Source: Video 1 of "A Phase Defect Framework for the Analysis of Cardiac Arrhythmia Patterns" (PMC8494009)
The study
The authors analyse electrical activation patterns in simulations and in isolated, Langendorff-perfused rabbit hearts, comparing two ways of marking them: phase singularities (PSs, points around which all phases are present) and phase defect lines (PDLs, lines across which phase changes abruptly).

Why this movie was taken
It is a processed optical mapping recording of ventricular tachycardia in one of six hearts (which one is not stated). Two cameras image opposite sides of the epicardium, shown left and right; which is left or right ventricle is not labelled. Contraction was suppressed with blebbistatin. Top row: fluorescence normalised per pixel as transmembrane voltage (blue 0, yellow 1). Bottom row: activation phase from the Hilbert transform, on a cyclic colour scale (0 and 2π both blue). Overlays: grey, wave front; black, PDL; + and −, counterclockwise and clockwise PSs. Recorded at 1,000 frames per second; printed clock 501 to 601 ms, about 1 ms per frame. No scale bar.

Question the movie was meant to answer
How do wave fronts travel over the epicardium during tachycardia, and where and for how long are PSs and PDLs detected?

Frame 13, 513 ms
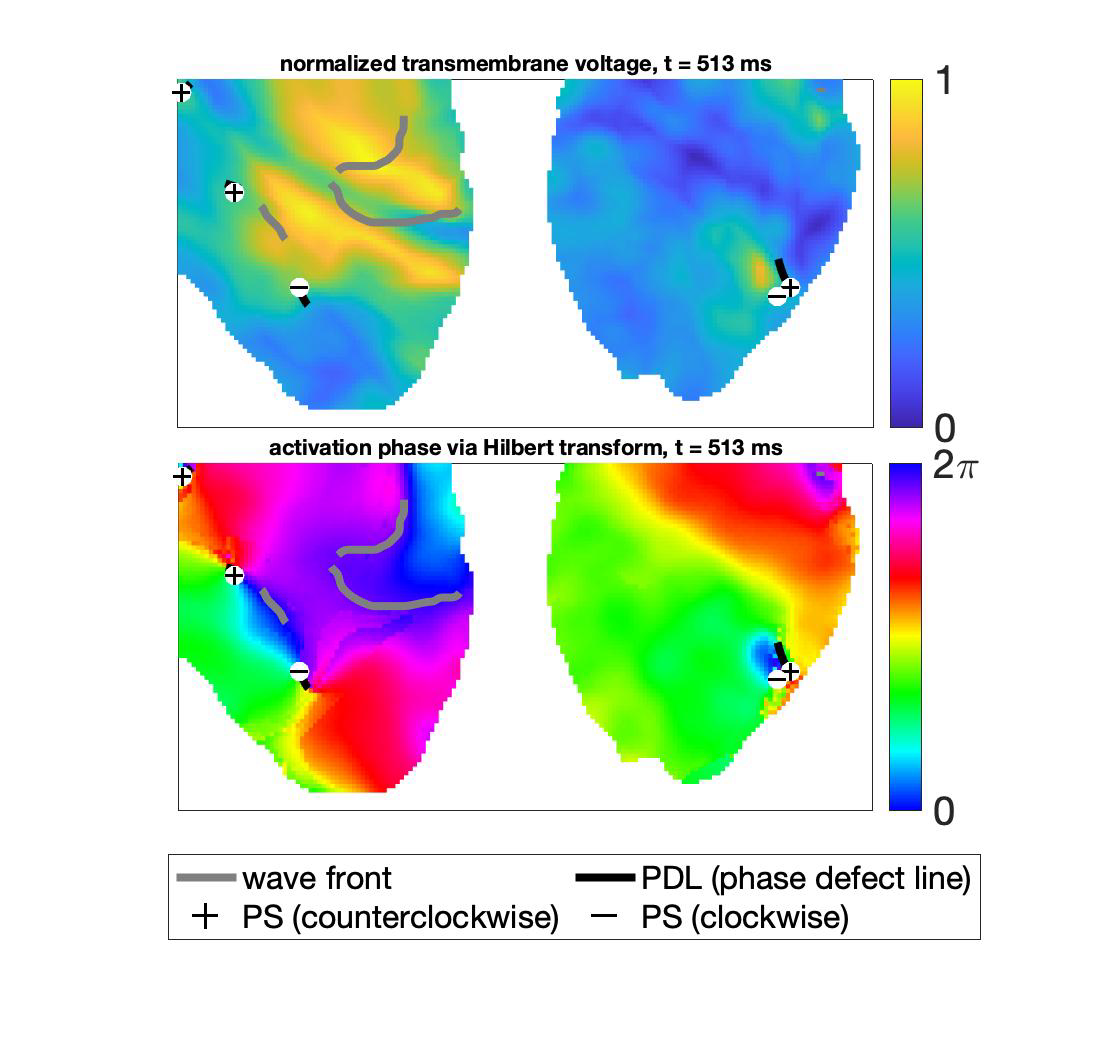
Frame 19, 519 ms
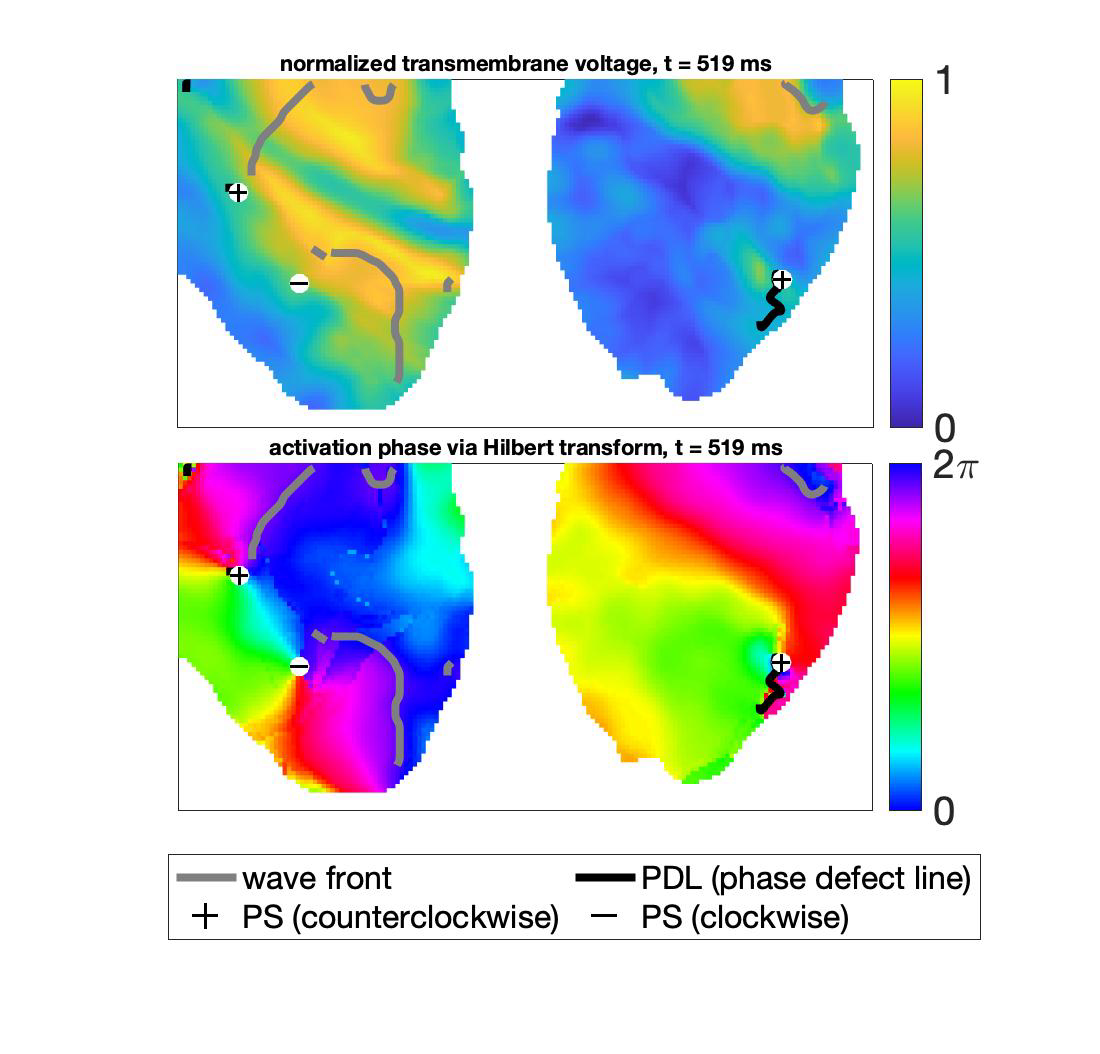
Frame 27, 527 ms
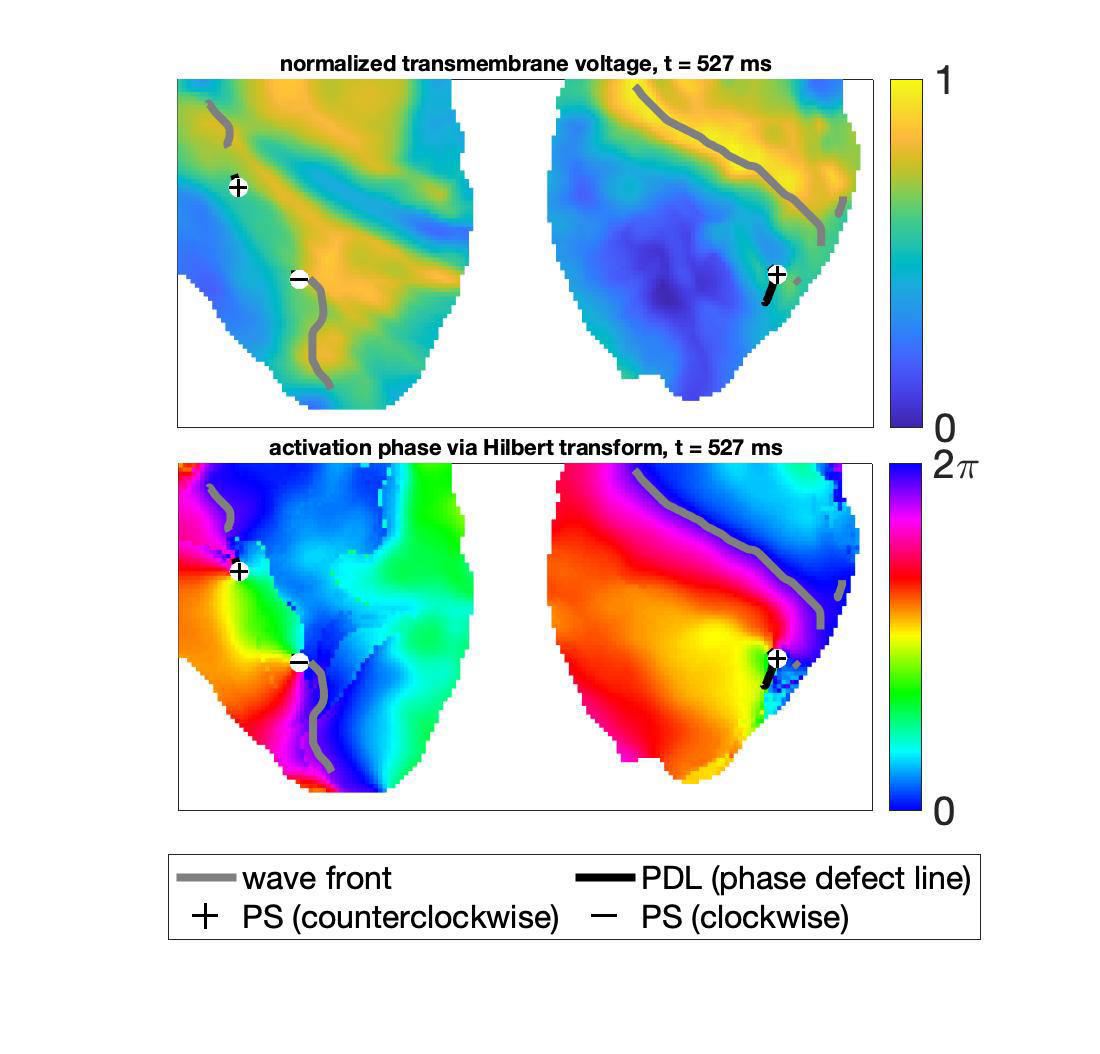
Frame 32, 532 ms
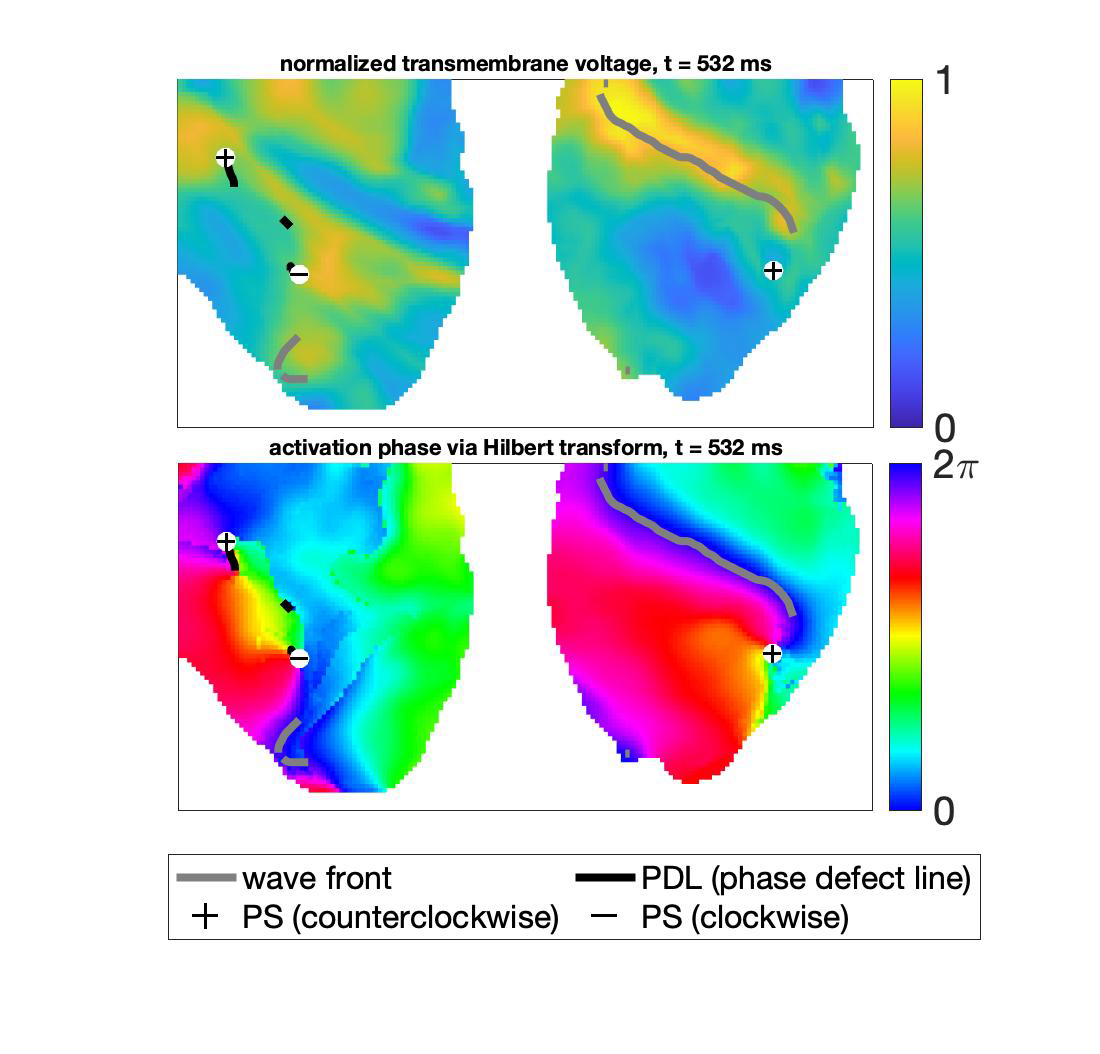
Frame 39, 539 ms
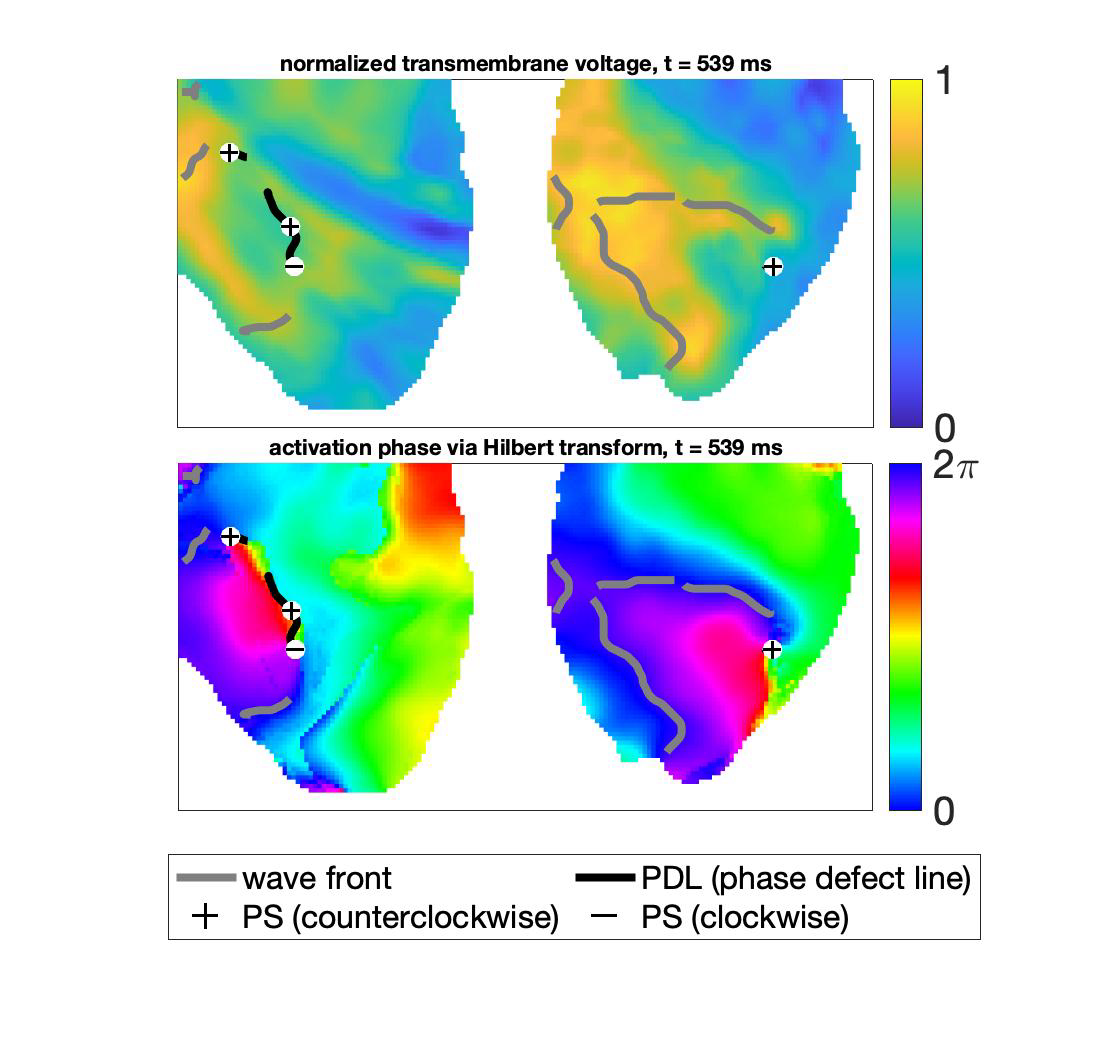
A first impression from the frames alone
Inner myocardium skips a beat, and PDLs appear where it is lapped by faster edges. Seen: inner myocytes peak near 515 ms, stay at intermediate voltage as the corridor wave fades around 546-553 ms, decline, and peak again near 593 ms. Their phase advances only once in that time, while both edges activate about every 44 ms. Long left-view PDLs at the corridor's inner side, basal edge and apical-lateral side occur between about 532 and 576 ms, while edge and interior are out of step. They are absent from 578 to 601 ms, when the interior fires with the edges. Inference: these PDLs may be phase-slip lines between a 1:1 and a roughly 2:1 domain. That would explain why excitation continues with no marker, and predicts PDLs that return on alternate cycles. Only one skipped beat is seen.

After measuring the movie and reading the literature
Part of a rabbit heart misses one beat
In one view of one rabbit heart recording, about a third of the imaged surface missed one beat during fast tachycardia, probably because it had not recovered when waves arrived from two sides, and the paper's block lines trace most of that patch's border.

The test that would decide the first reader's 2:1 idea, counting beats over many cycles, cannot be run on a 100 ms clip. Pacing for refractoriness and unfiltered traces are also missing. What follows rests on one skipped beat.

Within the left view, a patch of 389 of 1,211 blocks activates at 507 ms and next at 582 ms, 75 ms later. Tissue around it activates every 36-47 ms. In 389 of 389 patch blocks the steepest slope between beats stays below 20% of that block's own best upstroke, while 572 of 624 high-advance blocks show a middle peak. The central observation is confirmed in voltage as well as phase. The edge is less certain: 233 of 822 outside blocks are also quiet in the same fixed window, and a patch drawn from voltage alone is larger (622 blocks, overlap 0.63).

Timing suggests an ordinary cause. The corridor wave arrives 27 ms and the basal wave 37 ms after the patch has fired, when its voltage is still at about 0.7-0.58 of range; it stays above half for 47 ms, against 26-35 ms in its neighbours. Both waves probably met refractory tissue, but refractoriness is inferred. Decay slows at 544-547 ms, most at the rim. Electrotonic pull is one cause; blur or deeper tissue would look alike. The next beat captures the patch together with the corridor, and a small separate front appears in its upper part.

Black lines outline much of the patch: 97% of left-view black block-frames lie on lines where total phase advance differs. The mean is 31 blocks per frame at 532-576 ms, 10 before that and zero from 578 ms. Calling them phase slips is fair but nearly follows from the definition. The right view, with almost no slow tissue, also has 91-92% on such lines, so overlap does not prove a rate domain. A steady 2:1 rhythm is not supported: 75 ms is not 82-94 ms and entry differs between beats.

A similar silent region is clear in Video 3 (88 blocks, about 70 ms interval, ring beating between), while a second region there does not fit; Video 2 shows a long interval of about 60 ms, not a clear skip.

The paper reads PDLs as conduction block and describes full block after excitation surfaces, but I found no regional beat counts in it, and Figures 2C, 13 and 14 do not show this event. Blocked alternate waves at a longer-action-potential region are known in simulation, and block lines forming where front meets back are known in optical mapping. This is one new example of a known event.

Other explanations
1. Stable 2:1 beside 1:1 (first reader's inference): about 10%. For: one skip. Against: 75 ms interval, changed entry. The deciding test, many cycles, could not be run.

2. Small true local beat at about 547 ms hidden by smoothing or normalisation: about 8%. For: a shoulder exists; 86 of 493 low-advance blocks have a peak of at least 0.05. Against: amplitude falls with depth, no travel delay, 389 of 389 patch blocks below 20% of their own best slope. Unfiltered traces needed.

3. Optical blur, scattered light or deeper-layer excitation makes the shoulder: about 25% as a contributor; not separable here. It does not remove the skip.

4. Hilbert or display artefact: under 5%. The missing beat is in the voltage row; phase runs backwards in 1% of left-view block-frames. Against full confidence: the voltage-only outline matches the phase outline only at IoU 0.63.

5. PDL length as a physiological measure of edge-interior mismatch: not separable from the PDL definition. In the right view, where only 2% of blocks are below 1.7 cycles, 91-92% of black block-frames also lie on slip lines (7% of area; the shift null reaches 87-92%). Overlap therefore does not identify a slow domain.

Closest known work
Nearest opened: PMC4935945 (passages). In simulation every second wave is blocked at a region with longer action potentials (called Wenckebach block), and electrotonic effects spread the block. Same kind of event; there it is simulated, sustained, without PDLs. Left as new here: one optical-mapping example of a single skipped beat in a patch mostly bordered by PDLs. That is a small addition.

PMC8494009 (source, passages opened): same data and PDL = block line; no beat counts found.

PMC11584638 (passages opened): optical mapping in which a wave front running into a wave back makes a block line with a pair of pivots, and block lines grow, merge and split. Close for how the lines form; no regional missed-beat count in the passages read.

PMC13705599 (passages opened): functional block as a phase defect where a wave meets refractory tissue, including block without rotation.

PMC9275727 (passages opened): PDL detection methods.

PMC6215772 and PMC3465829 (abstracts only): frequency mapping of fibrillation.

Intermittent block at frequency-domain borders in fibrillation is recalled as long known; primary papers were not retrieved, so it is a lead only.

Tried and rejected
Hidden middle upstroke: not found in 389 of 389 patch blocks, while the peak test finds it in 572 of 624 high-advance blocks.
Sharp voltage-only outline of the patch: failed; 622 blocks, IoU 0.63, and 233 of 822 outside blocks also quiet in the fixed window.
PDL overlap as proof of a rate domain: rejected, because the right view shows it too. The slip-time test (1.0) is circular.
Steady 2:1: unsupported by intervals.
Clean repeat in both other movies: rejected; clear in Video 3 only.
Same heart in all movies from outlines (overlap 0.89-0.96): inconclusive.
Figure 13 as an earlier cycle of this recording: heart not identified.

